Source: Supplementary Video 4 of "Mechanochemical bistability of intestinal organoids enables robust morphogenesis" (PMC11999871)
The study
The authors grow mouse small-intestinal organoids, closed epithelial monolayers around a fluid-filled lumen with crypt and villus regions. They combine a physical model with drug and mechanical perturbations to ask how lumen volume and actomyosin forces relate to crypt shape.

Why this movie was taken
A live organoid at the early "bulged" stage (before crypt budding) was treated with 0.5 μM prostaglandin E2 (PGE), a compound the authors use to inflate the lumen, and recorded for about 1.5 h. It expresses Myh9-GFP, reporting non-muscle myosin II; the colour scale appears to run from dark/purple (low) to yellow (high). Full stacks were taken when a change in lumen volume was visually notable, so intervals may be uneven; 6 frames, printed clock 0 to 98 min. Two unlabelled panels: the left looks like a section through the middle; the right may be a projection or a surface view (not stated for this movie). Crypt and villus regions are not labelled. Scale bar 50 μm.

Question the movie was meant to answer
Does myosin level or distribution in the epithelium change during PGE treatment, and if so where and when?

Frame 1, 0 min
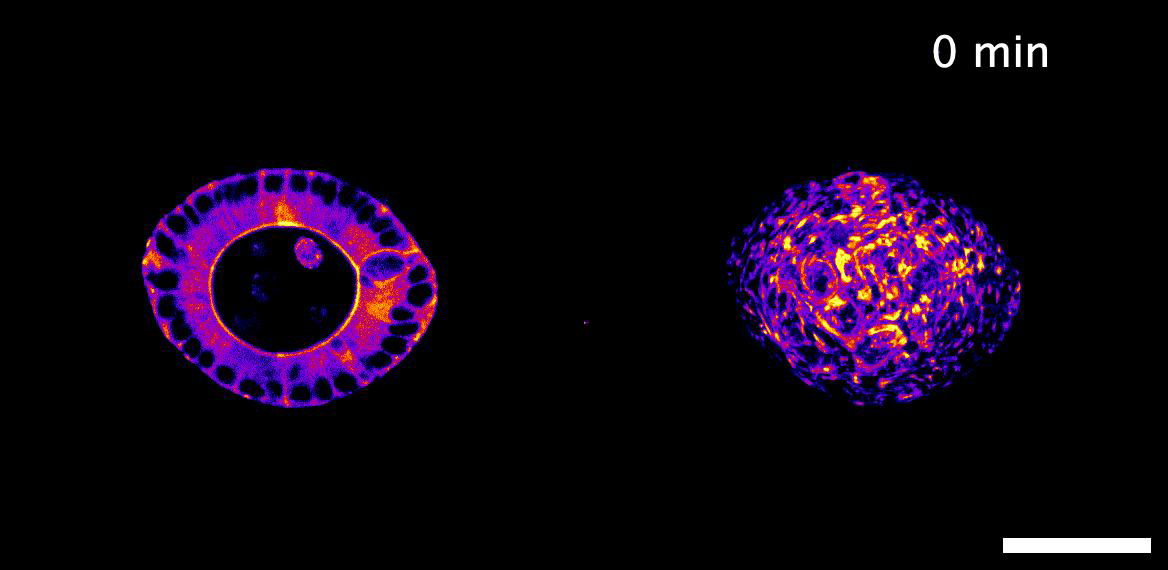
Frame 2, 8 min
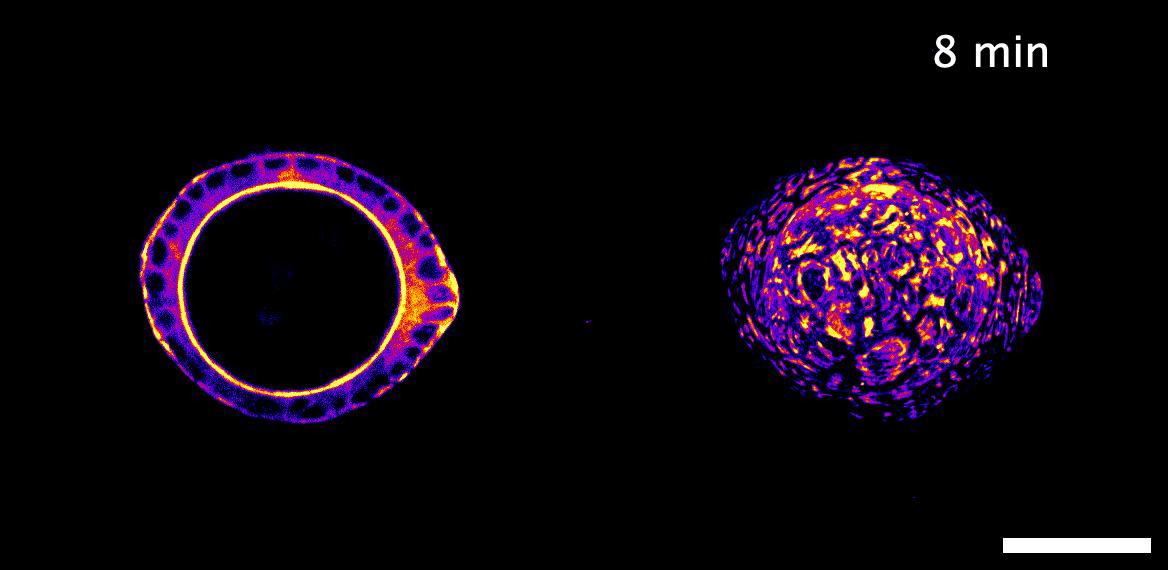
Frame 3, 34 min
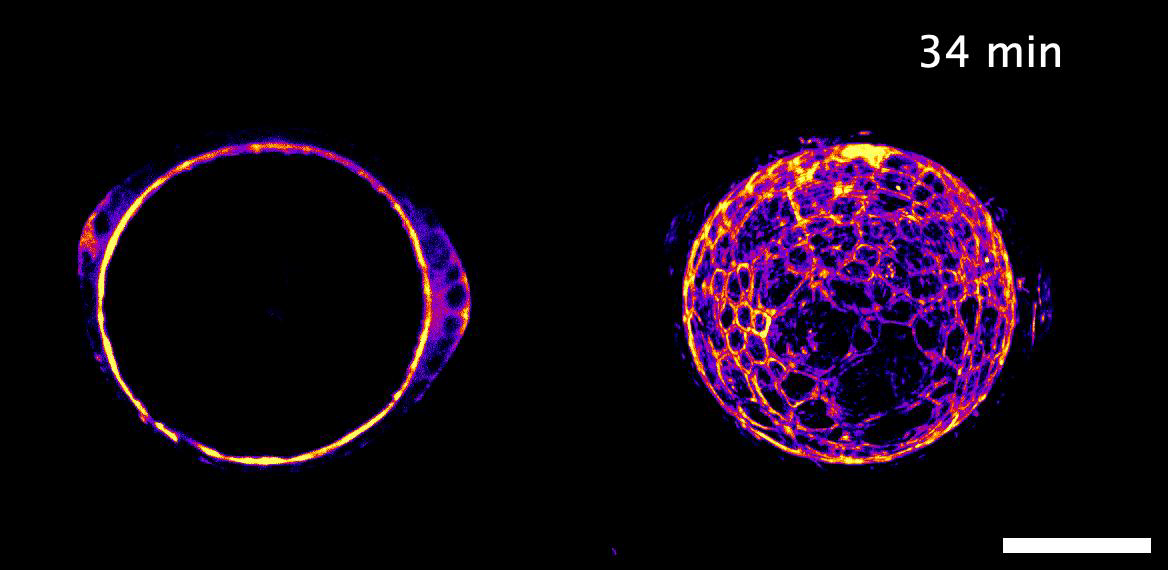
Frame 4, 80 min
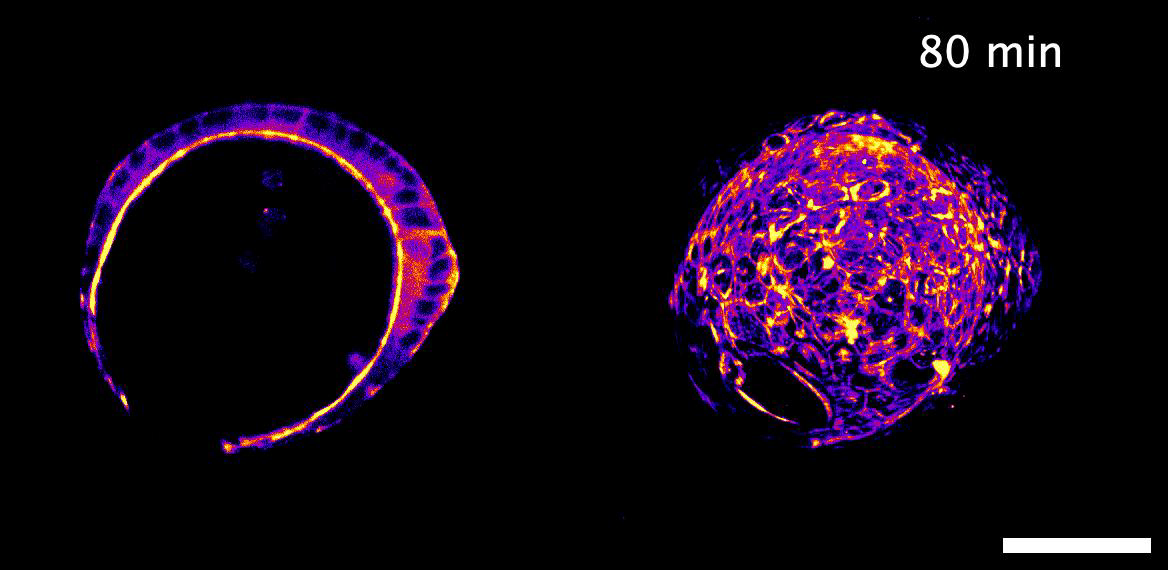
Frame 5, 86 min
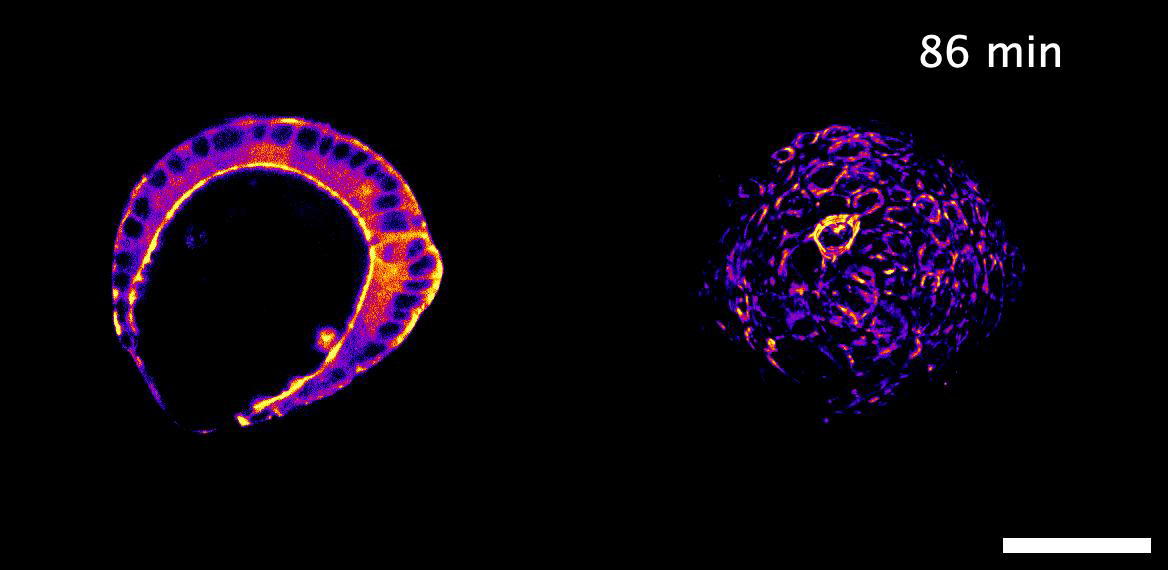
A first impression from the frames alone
At the same lumen diameter, cells and myosin differ between inflation and deflation. Seen: at 8 min most cells are about 10–15 μm tall with dim cytoplasm and a saturated, nearly uniform apical belt. At 86 min the lumen is about as wide, yet cells away from the gap are about 17–21 μm tall, with brighter cytoplasmic and basal myosin, while the flank by the gap stays thin. Inference: lumen size does not set cell state by itself. Strain has become localised near the gap, and myosin distribution depends on loading history (hysteresis), on release of tension, or on longer PGE exposure. The paired frames give a within-organoid control that the notes do not use.

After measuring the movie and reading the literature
Taller cells during emptying fit local cell width
In one gut organoid the cells are taller while its cavity empties than while it fills to a similar width, and this mostly fits the cells having become narrower because a very thin or torn patch takes up part of the wall, rather than a memory of past stretch.

The movie shows a bulged intestinal organoid filling under PGE and then emptying. The first reader compared 8 with 86 min, at similar lumen width, and saw taller cells and redistributed myosin during emptying.

What could not be tested comes first. There is one Myh9 organoid, no stack, no tracked cells and no untreated control, so cause is untested.

The height difference is real in this section. The lumen is 69 um across at 8 min and 77 um at 86 min. Away from the gap, the wall is taller at 86 min in 13 of 14 sectors, by a median 5.3 um; beside it, the wall is only about 2.5 um. Apical myosin is lower in 14 of 14 sectors, though often clipped. Cytoplasm is higher in 9 of 14 and basal signal in 7 of 14, so basal brightening is not confirmed.

Most of the height difference follows from cell width. At 86 min, 76 of 249 um of apical perimeter is very thin or empty, against 1 of 218 um at 8 min. Remaining cells have 5.7 um of apical length per visible nucleus instead of 7.3. A curve through the 0 and 8 min frames predicts 13.8, 18.7 and 23.3 um for 80, 86 and 98 min; we measure 13.2, 19.6 and 25.0, all within about one nucleus of counting error, two at its edge. That curve rests on two points and leaves 0.9 um of the 4.7 um difference unexplained. So lumen size alone does not set cell shape, and strain is concentrated near the gap, but shape memory is not needed.

In Video 3, the only other organoid that drops and refills, the wall after the drop is thicker than the filling curve in 4 of 8 frames, by -1.2 to +2.3 um; the last three frames are all thicker. A focal thin spot precedes that drop.

One result goes against a purely geometric reading. At equal local height, basal signal is brighter during filling in 8 of 8 usable sectors and apical in 7 of 8; cytoplasm is 4 of 8, with a small regression offset the same way. Early PGE action, tension loss, clipping, bleaching or different cells could each do this, and the direction contradicts the reader's basal claim.

The paper prints these frames in Extended Data Fig. 1F as relocation during inflation, with arrows also on emptying frames. Extended Data Fig. 2D already shows that cutting bulged organoids shrinks the lumen and thickens the wall (N=11). Focal rupture of swelling spheroids is known in Hydra. What remains new is a paired comparison in one organoid, and a caution that frames from 80 min probably show a breached wall.

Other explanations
(1) History dependence of cortical myosin. At equal local height, filling (8 min) is brighter than emptying (80+86 min) for basal signal in 8/8 non-extrapolated sectors and apical in 7/8; cytoplasm 4/8. Regression on height gives filling offsets of basal +54 (95% 30 to 77), apical integral +75 (48 to 101), cytoplasm +14 (1 to 29), so cytoplasm also carries a small offset. Intervals treat sectors as independent. For: consistent within the frames. Against: the direction is opposite to the claimed basal brightening; clipping, gain, bleaching, curvature and different cells are uncontrolled. About 15% as real mechanical memory.
(2) Early PGE response or longer exposure: not separable from direction with one organoid; about 20% as contributor to the cortical offset.
(3) Tension loss after breach lowering apical myosin: fits the apical fall (14/14), but narrowing alone may do so too; about 35% as contributor.
(4) Section-plane difference: about 15% as main cause of the height change. For: nuclear count 15 vs 19. Against: what look like the same cells appear at 80 and 86 min, thin and tall wall coexist in one section, and the hole is in the projection.
(5) Display scaling or bleaching: cannot make cells taller; may give part of the intensity offset (all three compartments shift the same way). Flat-cell cytoplasm drops below black level, so the 34 min thickness (4 um) is probably underestimated.

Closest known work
Nearest: PMC11999871 (the source, opened). Same: these frames, cell thickness tied to area, and thickening after a breach (Extended Data Fig. 2D, by cutting). Differs: the breach here is apparently spontaneous under PGE, and filling and emptying are compared at similar lumen size. What is left as new is only that paired comparison and an unproven cortical myosin offset.
PMC11925399 (opened by passages): regenerating Hydra spheroids swell, stretch at actin foci, rupture there and release fluid. Same: focal strain and rupture. Differs: bilayered animal tissue, no matched-size cell height or myosin.
PMC12164025 (opened by passages): commentary on the source; bulged/budded shape hysteresis only.
PMC8664257: search abstract only; Hydra osmotic inflation/deflation cycles.
Epithelial active superelasticity is recalled from memory and was not retrieved; a lead only.

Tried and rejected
Nuclear counts at 34 min discarded (no resolvable nuclei in flat cells). Video 3 frames with failed outlines (11-14, 17-22) or a bright lumen (1-3) were not used; frames 15-16 (12.7 and 11.7 um at lumen 253-255 um) were also left out of the filling curve and lie about 1-2 um above it. Whole-wall volume by revolution was too model-dependent to decide anything, but its 18% rise goes against constant volume. Six of 14 sectors needed extrapolation for the equal-height comparison; results are restated on the other eight.

